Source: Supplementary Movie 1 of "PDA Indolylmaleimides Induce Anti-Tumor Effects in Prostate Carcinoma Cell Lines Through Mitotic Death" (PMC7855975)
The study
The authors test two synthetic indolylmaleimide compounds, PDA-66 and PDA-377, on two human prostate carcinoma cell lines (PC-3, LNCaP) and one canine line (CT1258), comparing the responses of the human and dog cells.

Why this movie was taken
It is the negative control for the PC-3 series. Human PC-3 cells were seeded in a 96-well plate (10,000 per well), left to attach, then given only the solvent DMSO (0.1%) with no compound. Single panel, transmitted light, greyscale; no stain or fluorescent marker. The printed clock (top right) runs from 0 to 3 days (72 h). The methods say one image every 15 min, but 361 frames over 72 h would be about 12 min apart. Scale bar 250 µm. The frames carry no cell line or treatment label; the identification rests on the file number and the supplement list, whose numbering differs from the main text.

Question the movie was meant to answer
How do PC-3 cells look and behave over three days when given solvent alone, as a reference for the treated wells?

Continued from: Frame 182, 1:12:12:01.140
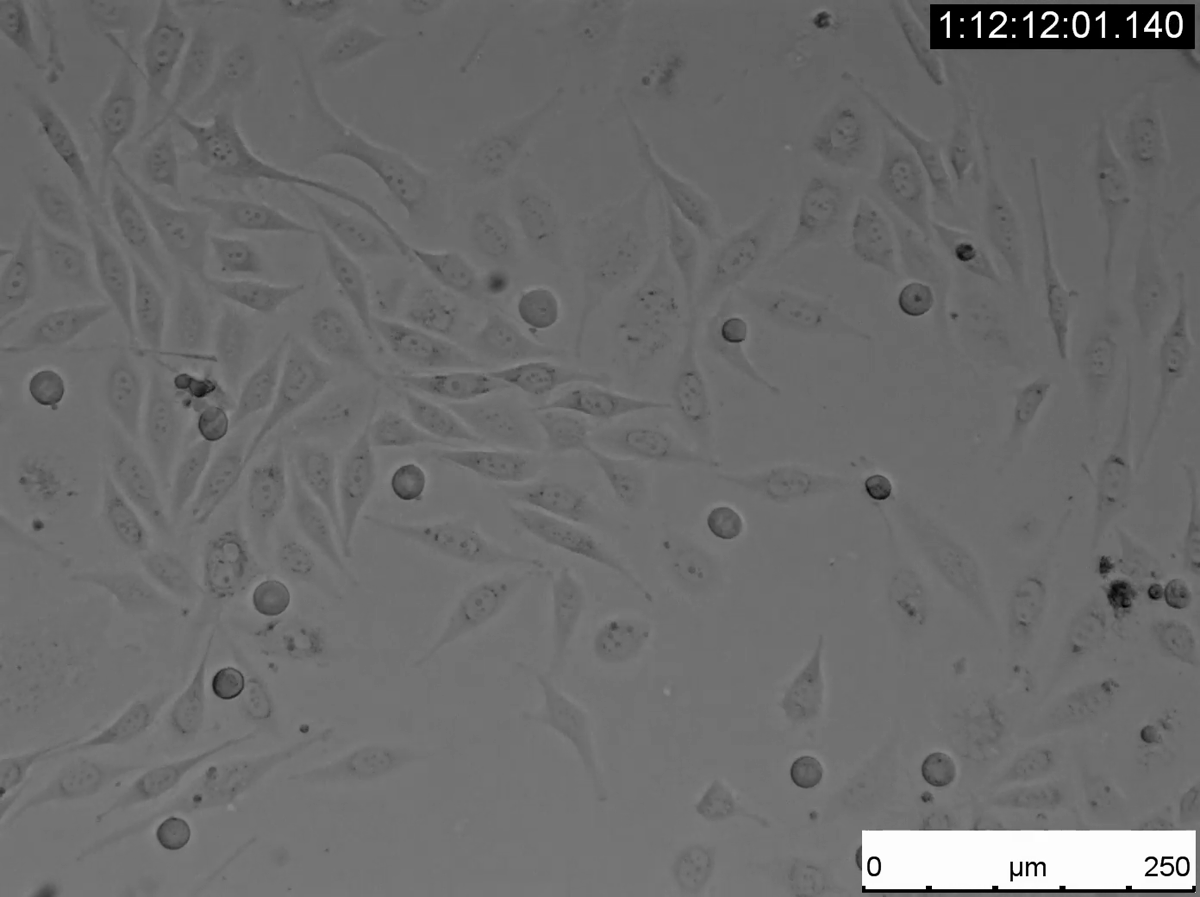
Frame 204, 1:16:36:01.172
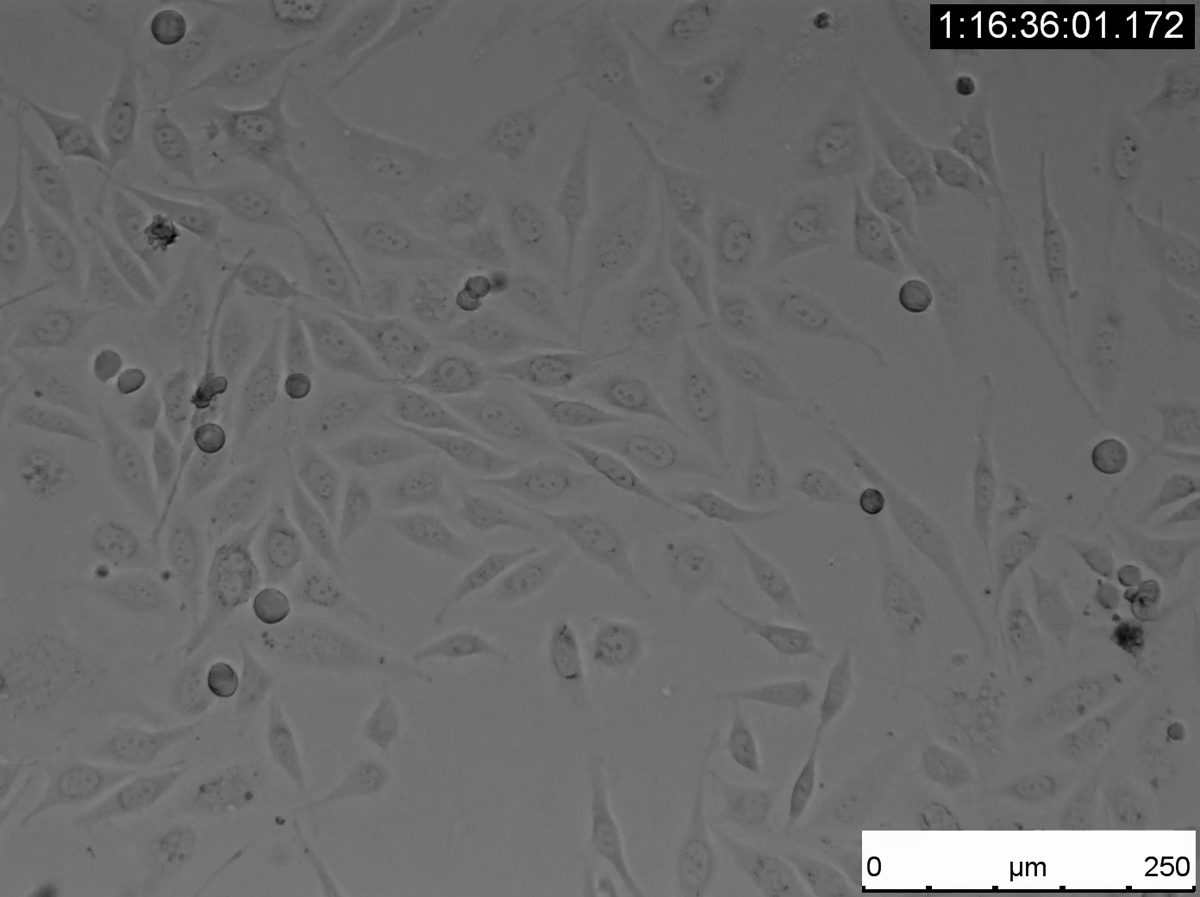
PC-3 division is now brisk under solvent, and successful mitoses are short. Two round cells at lower right each become paired spheres by 37 h and are respreading by 37.6 h. The angular cell above them gives the full sequence: still attached at 37 h, round at 37.6 h, two spheres at 38.4 h and flat daughters by 39.2 h. Adhesion loss, spindle action, cytokinesis and re-adhesion thus fit within roughly two hours. An upper-right cell follows the same course, and a left-hand round cell has just become two ovals. The daughters crawl into the remaining gaps.

The slow class persists. One round cell beside the left group still shows no daughters after about 12 h, and the small dark sphere at centre-right is unchanged, so arrest, detachment or death remain possible.

An upper-left cell, round at 37.6 h, darkens within an hour and is a ragged, knobbly mass by 40.6 h, probably apoptosis, perhaps after a failed mitosis. Death remains scattered while growth dominates.

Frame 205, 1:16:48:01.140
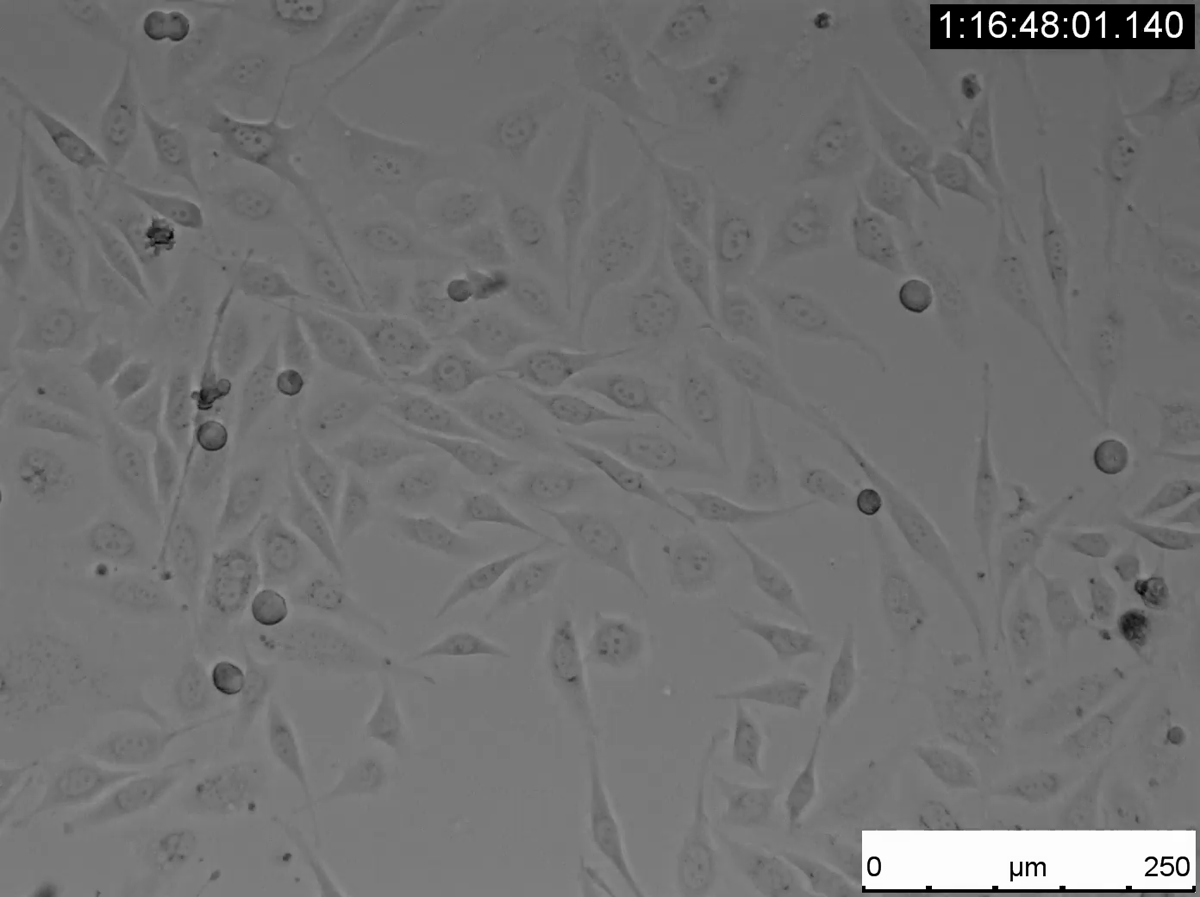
PC-3 cells go through two fast steps of division within these 12 minutes. The round cell at the top left pinches into two equal, joined lobes: cytokinesis, in which an actomyosin ring cuts between chromosome sets the spindle has probably just separated. The two ovals on the left, still smooth and rounded before, are now flat and angular with pointed tips. This confirms that they were viable daughters and shows how quickly new adhesions and actin protrusion restore spread shape.

Two large round cells on the right are unchanged but differ in history. One rounded only within the last half hour or so, which fits metaphase; the other has been round since about 31.5 h, over nine hours, far too long for ordinary mitosis, so arrest or detachment is likelier. The older round cells at lower left and the small dark sphere also stay round.

Death continues locally. At the right-edge cluster, a pale, folded body shrinks into a dark, crumpled one and the dark mass beside it becomes more compact, while the small dark sphere at upper right turns knobbly. Shrinkage and blebbing favour apoptosis, unproven without a marker. Adjacent spindles remain attached, so the loss is not spreading.

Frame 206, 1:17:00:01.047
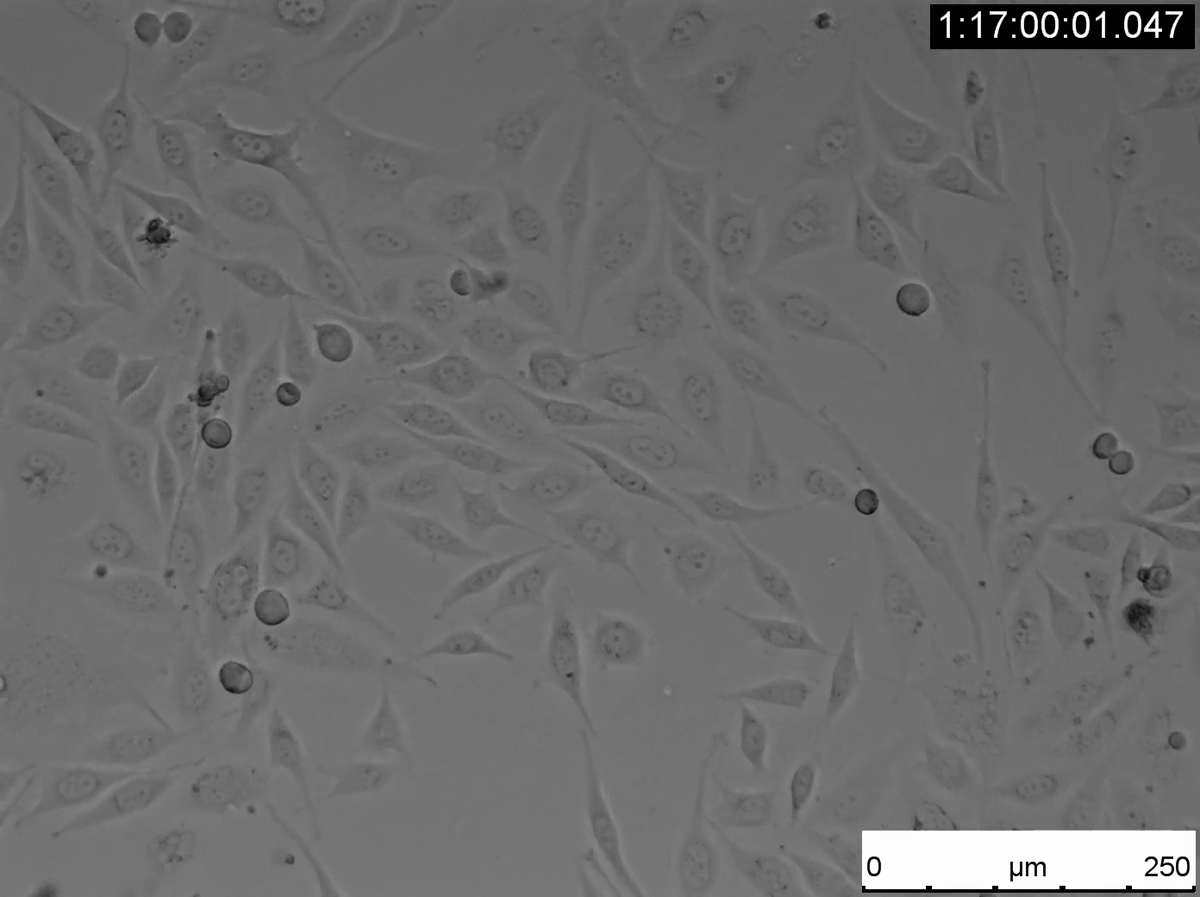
PC-3 cells continue to divide quickly under solvent. Of the two large round cells on the right, the recently rounded one splits into two touching spheres within 12 minutes, so it goes from rounding to daughters in well under an hour. The daughters are equal and each about three-quarters of the mother's diameter, so each holds a little under half her volume, as expected for symmetric cytokinesis rather than blebbing. That cell was therefore in mitosis; its companion, round since about 31.5 h, still shows no furrow. The joined lobes at the top left have become two distinct, rounder spheres, so their furrow has probably finished closing, though a thin midbody bridge would not be visible.

In the left-centre crowd, a spindle cell has rounded, keeping a short tapered tip, as it would if adhesions were released on entry to mitosis. At lower right, the lower of two spindles linked by a thin process becomes a compact oval as the link disappears, through retraction or early rounding.

The older round cells persist, and the dying cells at the right edge only deform further.

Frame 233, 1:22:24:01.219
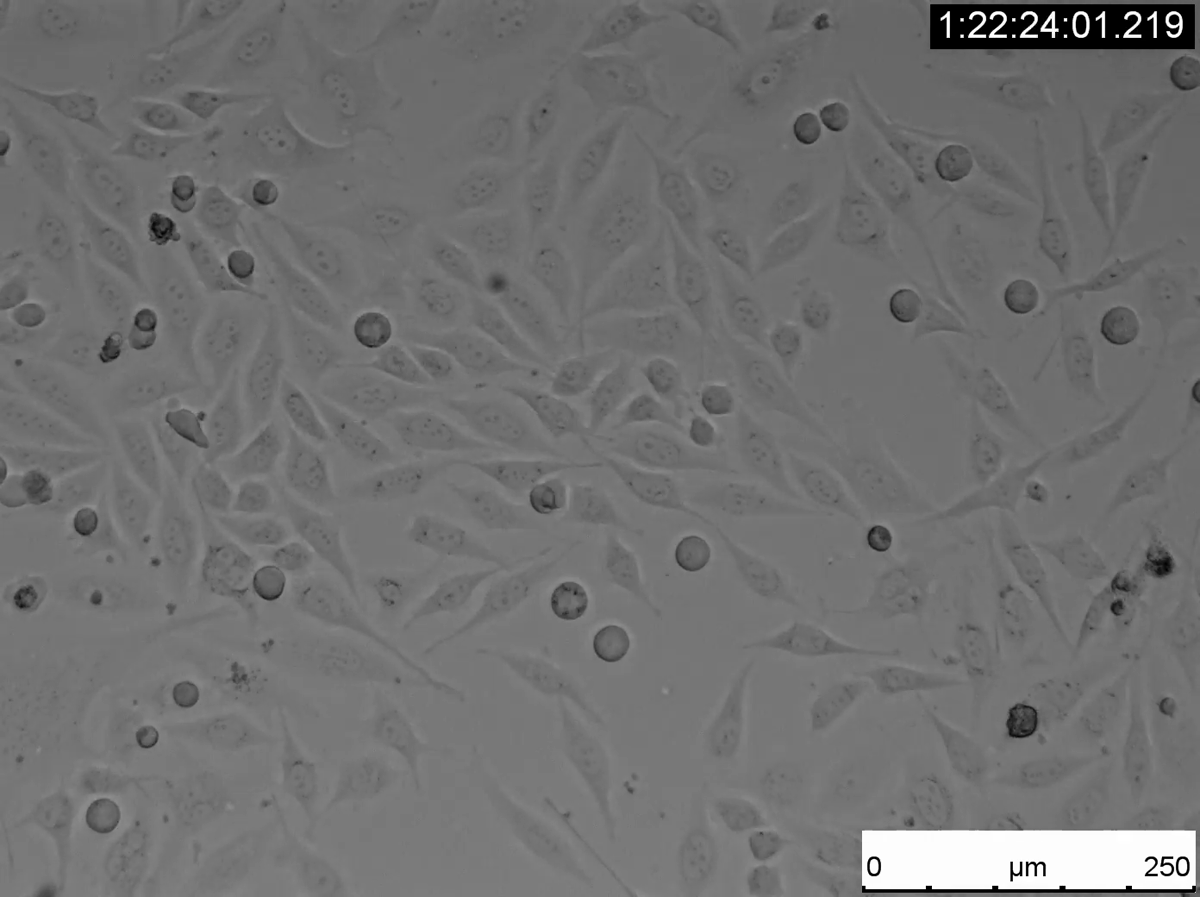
Mitotic entry has surged: roughly 25 to 30 cells and daughters are now round, about twice as many as before, so crowding is not yet suppressing proliferation. Partial synchrony from common plating may contribute. Many divisions remain fast: an upper-right cell still angular at 45.6 h is two spheres by 46.4 h, and two central pairs flatten over the same interval. The daughters seen at the right at 41 h re-spread within an hour.

Part of the round count comes from slow cells. The right-hand companion has now stayed round for about 15 h, strongly favouring arrest or detachment over ordinary metaphase, and a central cell has done so for over four. One older lower-left round cell sinks into a flat area with dark lobes, showing no daughters, again suggesting slippage or death.

At lower right and left, two flat, granular cells contract into dark, rough balls within an hour and do not divide. The lower-right one stays wrinkled, probably dying; respreading after failed mitosis may therefore not ensure survival.

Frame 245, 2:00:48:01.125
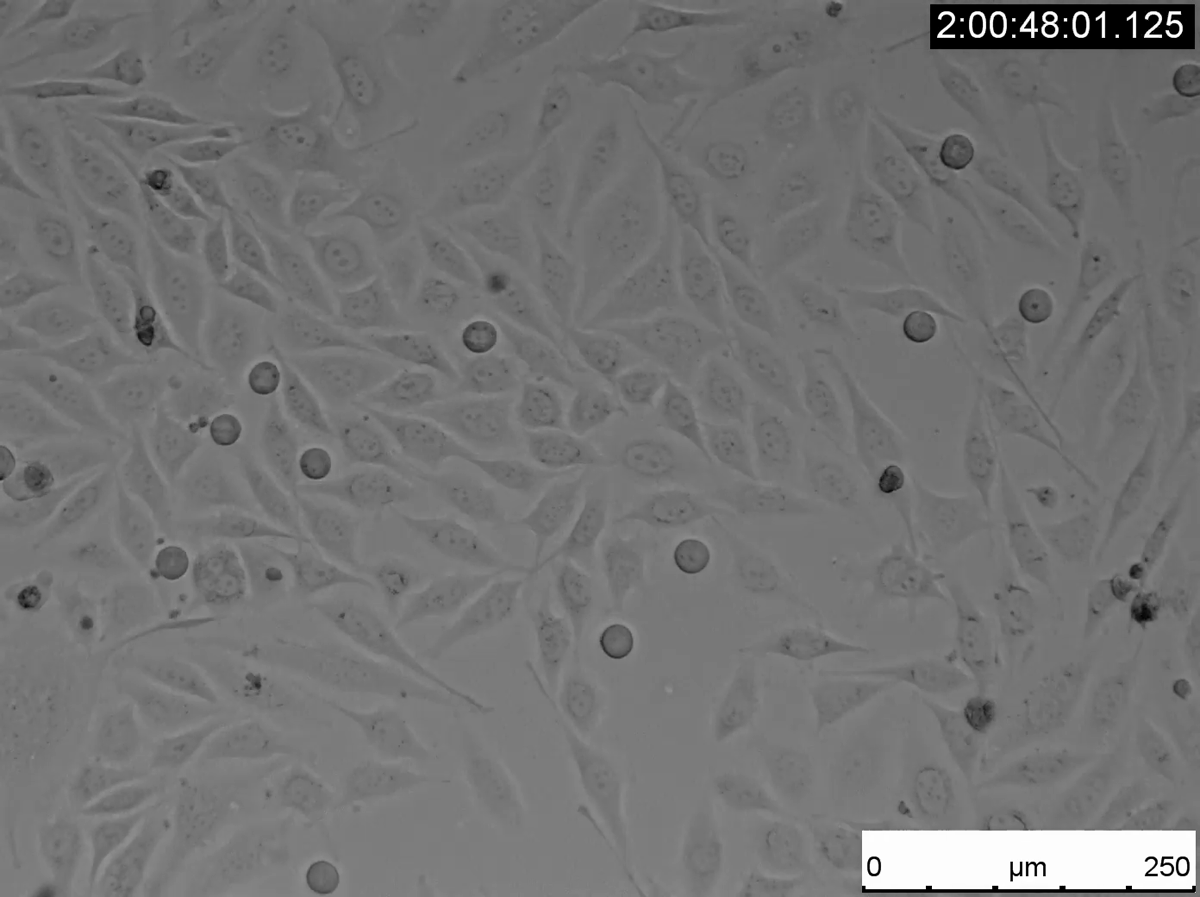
The PC-3 division surge is clearing: completed mitoses roughly halve the round count, from 25-30 to about 15, as daughters re-adhere. A mottled round cell below the central group is still single at 47.2 h, forms two spheres by 47.6 h and two parallel spindles by 48 h, so cytokinesis and re-adhesion take under an hour. Round cells at upper centre-left, lower left and right also divide. Entry continues, with four new round cells in the left-centre crowd by 48.8 h.

The slow class remains: two round cells below the centre and three at upper right show no furrow for all 2.4 h. One of the three is the right-hand companion, now round for about 17 h, and another has been round since 43.4 h, so these are not cells passing normally through metaphase.

The wrinkled lower-right cell briefly swells smooth, then becomes compact and granular, probably as its membrane fails late in death. The small dark centre-right sphere turns into two dark lobes that do not spread, favouring apoptotic fragmentation over division.

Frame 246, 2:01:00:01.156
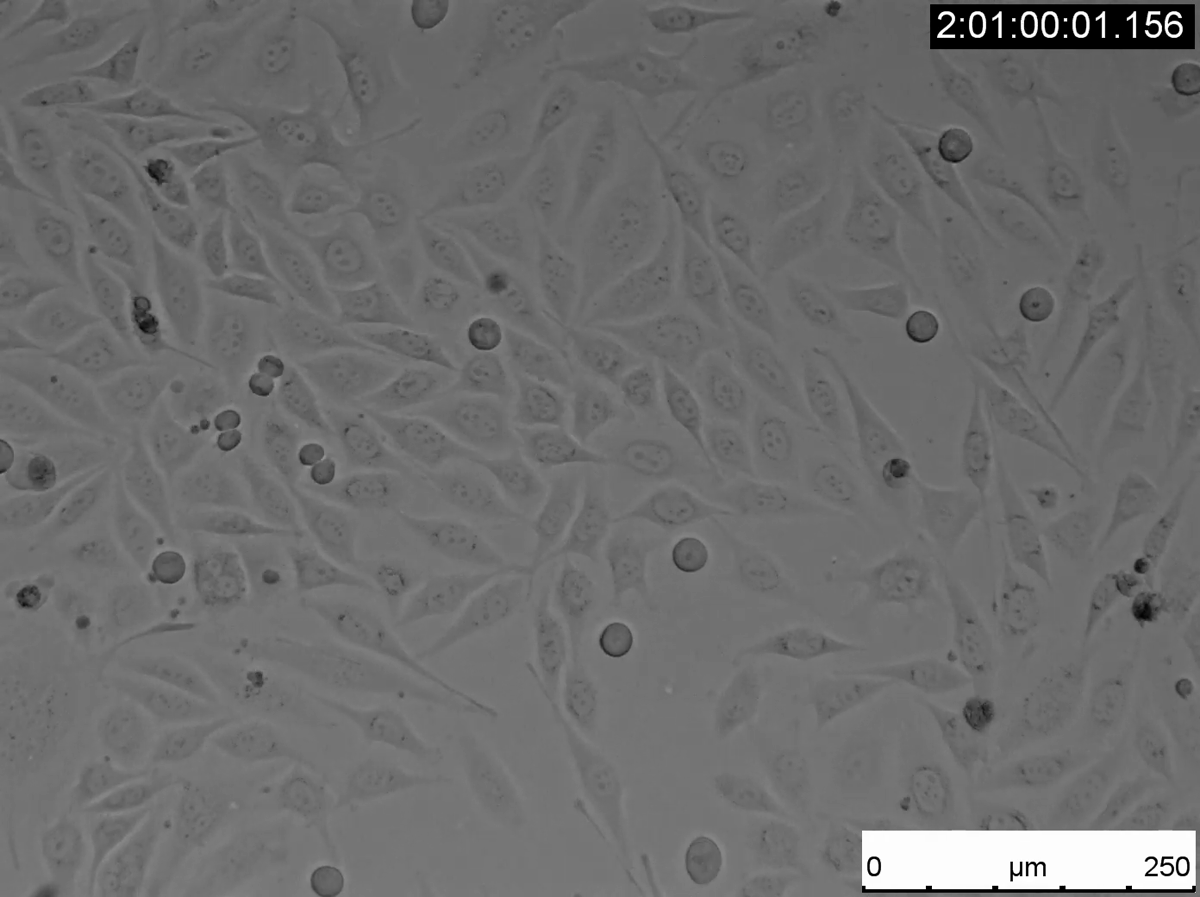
Three of the four newly rounded PC-3 cells in the left-centre crowd complete the visible part of division almost together, each going from one sphere to two equal, touching daughters within 12 minutes. An actomyosin ring has probably just cut between separated chromosome sets. In one, a faint band crossed the mother just before, perhaps the metaphase plate, and the daughters lie on either side of it, as a spindle perpendicular to the plate would place them. Their near-synchrony could be shared timing of mitotic entry or chance; the fourth stays single.

Entry continues too: a flat cell at the top edge becomes a sphere, and a spindle cell at the bottom contracts to a smooth oval, probably releasing adhesions for mitosis, though neither has divided yet. Elsewhere, an interphase spindle at the upper left draws in its outer tip.

The two round cells below the centre and three at upper right still show no furrow, so arrest remains possible.

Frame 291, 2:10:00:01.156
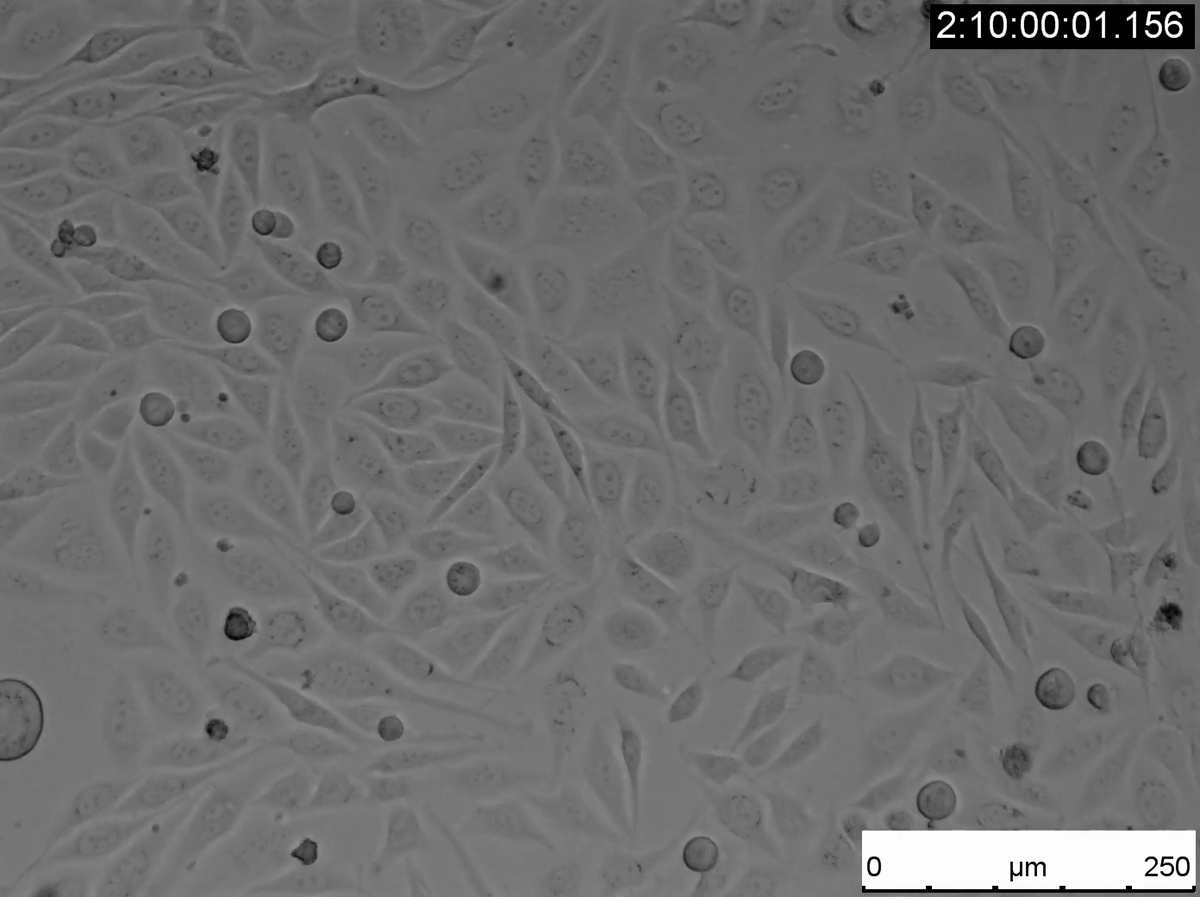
PC-3 cells under solvent keep cycling as they near confluence. A second cluster of divisions fills the centre near 51.4 h, with at least four pairs of small daughters at once, and daughters spread into most of the lower-centre gap. The three pairs just divided in the left-centre crowd are flat by 50.4 h, so efficient divisions persist.

The slow class now shows its outcomes. Both round cells below the centre stay round until about 55.4 h, over 11 h each, then flatten by 56.4 h as apparently single cells, favouring mitotic slippage or failed cytokinesis. Of the three at upper right, the companion fragments by 50.6 h after about 19 h round, favouring death during arrest. The second, round since 43.4 h, blebs at 55 h, briefly forms two lobes, then settles as one broad, pale cell, as if its daughters failed to separate; a flat cell beside it rounds at 56 h and divides by 56.6 h. The third stays round. The bottom oval I read as entering mitosis stays rounded all 9 h, so ordinary division is unlikely.

The giant left-edge sheet contracts near 57 h into a smooth body, about 60 µm tall. This suggests a viable, perhaps polyploid cell rounding for mitosis, though detachment is possible. A granular cell at lower left becomes a dark, rough ball, probably dying.

